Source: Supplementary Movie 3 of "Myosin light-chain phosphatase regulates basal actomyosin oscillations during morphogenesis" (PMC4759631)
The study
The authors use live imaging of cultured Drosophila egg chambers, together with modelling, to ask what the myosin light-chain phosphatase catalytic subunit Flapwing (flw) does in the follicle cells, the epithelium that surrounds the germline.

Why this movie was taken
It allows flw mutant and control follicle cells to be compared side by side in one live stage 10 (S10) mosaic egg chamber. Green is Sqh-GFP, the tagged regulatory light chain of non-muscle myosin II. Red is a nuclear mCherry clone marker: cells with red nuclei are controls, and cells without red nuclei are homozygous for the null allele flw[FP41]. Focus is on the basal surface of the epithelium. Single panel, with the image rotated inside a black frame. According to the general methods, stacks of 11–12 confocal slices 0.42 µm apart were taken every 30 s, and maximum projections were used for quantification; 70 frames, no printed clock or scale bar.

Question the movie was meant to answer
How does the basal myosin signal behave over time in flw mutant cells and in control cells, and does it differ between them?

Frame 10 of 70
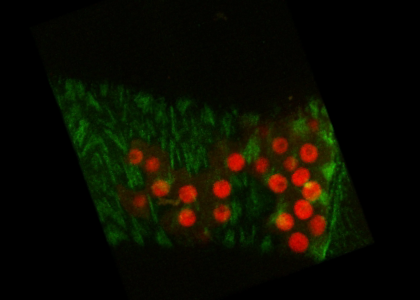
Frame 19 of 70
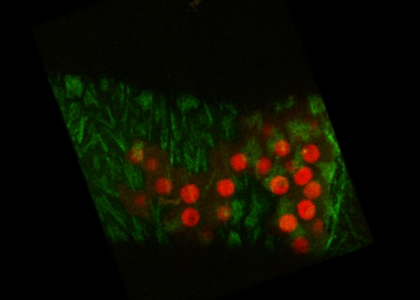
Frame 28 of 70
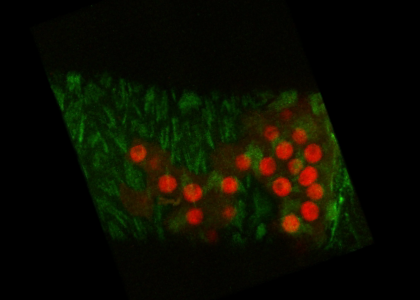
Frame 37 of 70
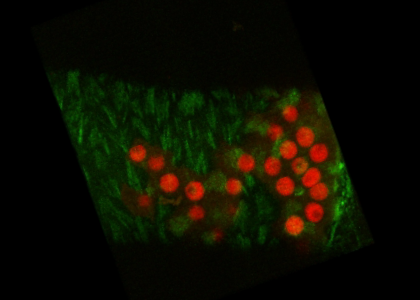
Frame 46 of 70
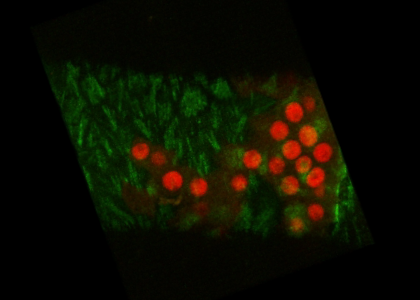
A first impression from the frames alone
A very small, bright Sqh-GFP focus flashes repeatedly at one site among control cells. Seen: a compact spot or short bar appears beside the same control nucleus near frames 8, 22, 30, 37–40, 48 and 56, with a weaker signal near 63–64. It is nearly absent between flashes. From frame 22 the gaps are about 8–10 frames (about 4–5 min at an assumed 30 s per frame), and at frames 38–40 it is among the brightest structures near the nuclei. The notes give only its returns near frames 30, 38 and 48. Inference: it could be one cell with a very small basal footprint that concentrates its whole pulse into a point, a multicellular vertex that contracts periodically, or a cell being squeezed from the basal surface. It seems faster than the roughly 6 min cycle of a nearby control, so cell area might tune pulse period.

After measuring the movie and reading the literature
Tiny myosin spot flashes beside one control nucleus
In one fly egg chamber, one small patch of the motor protein myosin among genetically normal cells flashed nine times, about every four minutes, probably a compact version of the known myosin pulse, but which cell or cell corner owns it could not be determined.

Who owns this flashing spot could not be tested: the movie has no membrane marker, and I did not correlate the spot with each surrounding cell. What follows concerns one site in one movie.

Follicle cells of a stage 10 fly egg chamber pulse myosin at their bases. The reader noticed a tiny bright focus flashing among control cells. It is real. Following the neighbouring control nucleus, I found nine flashes, including all seven the reader listed. From frame 22 they come every 8-9 frames, 4-4.5 min at the stated 30 s interval. The site dims nearly to its surround between flashes, and its light does not follow nuclear red, which argues against focus shifts. Six of nine flashes are compact; three are broad. The last six lie beside the nucleus but slide 11 pixels; the first three are a few pixels off with other shapes, so calling all nine one site is partly inference.

The spot is not the visible pulse of the left-hand footprint, which cycles every 13 frames. In two of nine flashes a wider band lights up with the spot at its end, and the correlated patch is about half the usual domain size. I therefore favour the known basal pulse of one cell, showing a small base or concentrated in a corner. Three results weaken this. Among the ten sites listed nearby, the spot has the shortest period and largest relative amplitude. Separate patches above and below it also correlate in frames 21-45, as a shared contact might show. Red at the spot looks like control cytoplasm but may be bleed from adjacent nuclei, so a thin mutant tip is not excluded.

Squeezing out is less likely, because flash area does not shrink, though centripetal cells near this border do narrow their bases. The idea that a small base speeds the pulse finds no support: area and period were uncorrelated in three movies, and another equally small domain here has a 21-frame period.

Short periods are common in the control movies: 15 of 46 and 23 of 41 pulsing sites in Movies 2 and 4. Neither movie has a small domain as strong relative to its own median, but they were not registered. Movies 1 and 7 gave no usable test.

The source paper reports control pulsing with a preferred 6.6 min period and plots intervals down to about 4 min; its text and the figures I opened do not mention such a focus. What is left as new is a single, unusually compact example.

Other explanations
(1) Multicellular vertex or contact pulsing, about 25%. For: compact, lies between several nuclei, triangular with thin arms at 29-31, correlated patches outside the spot in frames 21-45. Against: 2 of 9 flashes fill an area to one side. (2) A cell being squeezed off the base, e.g. a leading centripetal cell, about 10%. For: near the nurse-cell border, where such cells narrow basally (PMC10112906). Against: half-maximum area over the last six flashes is 15, 36, 31, 44, 30, 83 px, with no shrinkage. (3) A thin mutant cell tip, about 5%: red at the spot is 44, near or above control cytoplasm (32-36) and far above mutant (7-11), but bleed from adjacent nuclei can raise it, so this is not excluded. (4) Focus or other artefact, under 5%: no correlation with nuclear red, flat surround. (5) Cell area sets the period: not supported. Spearman 0.03 (n=15, p=0.91), -0.27 (n=46, p=0.07), 0.11 (n=41, p=0.51); the only other equally small domain near the spot (85 px) has a period of 21 frames. Domain area is only a proxy for cell area.

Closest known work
Nearest: PMC4759631 (source, opened), periodic basal Sqh pulsing in control cells with intervals including about 4 min; what is left is one unusually compact, strong example. Others opened, passages only: PMC5399299 (basal myosin is normally medio-basal and moves near junctions after E-cadherin inhibition; here no such inhibition); PMC5865161 (ROCK/phosphatase oscillator drives medial pulses, junctional Rho1 constant); PMC10112906 (leading centripetal cells constrict basally near the nurse-cell border; no pulsing focus in passages read); PMC11001887 (pulses inversely correlated with basal area before a later expansion wave, positively during it); PMC5110244 (zebrafish retinal cells shrink basal feet with episodic myosin; no shrinkage here).

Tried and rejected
Rejected explanations: focus shift, repeated frames, spot as part of the left footprint, progressive squeezing, area-period scaling. Rejected measurements: a 60 px small-area cut-off missed the spot itself (86 px), so I used under 0.55 of each movie's median, which finds it: 2 of 15 domains in the main movie region, 7 of 46 in Movie 2, 9 of 41 in Movie 4; highest amplitude relative to the movie's median is 1.74 for the spot, 1.02 in Movie 2, 1.32 in Movie 4. The compact-event detector found the frame 38 flash but missed the repeat site because the focus moves with the tissue; it listed 7 other repeat sites at the border side of the main movie, 73 in Movie 2, 62 in Movie 4, 220 in Movie 1 and 0 in Movie 7. It is not specific and its counts were not used for or against.

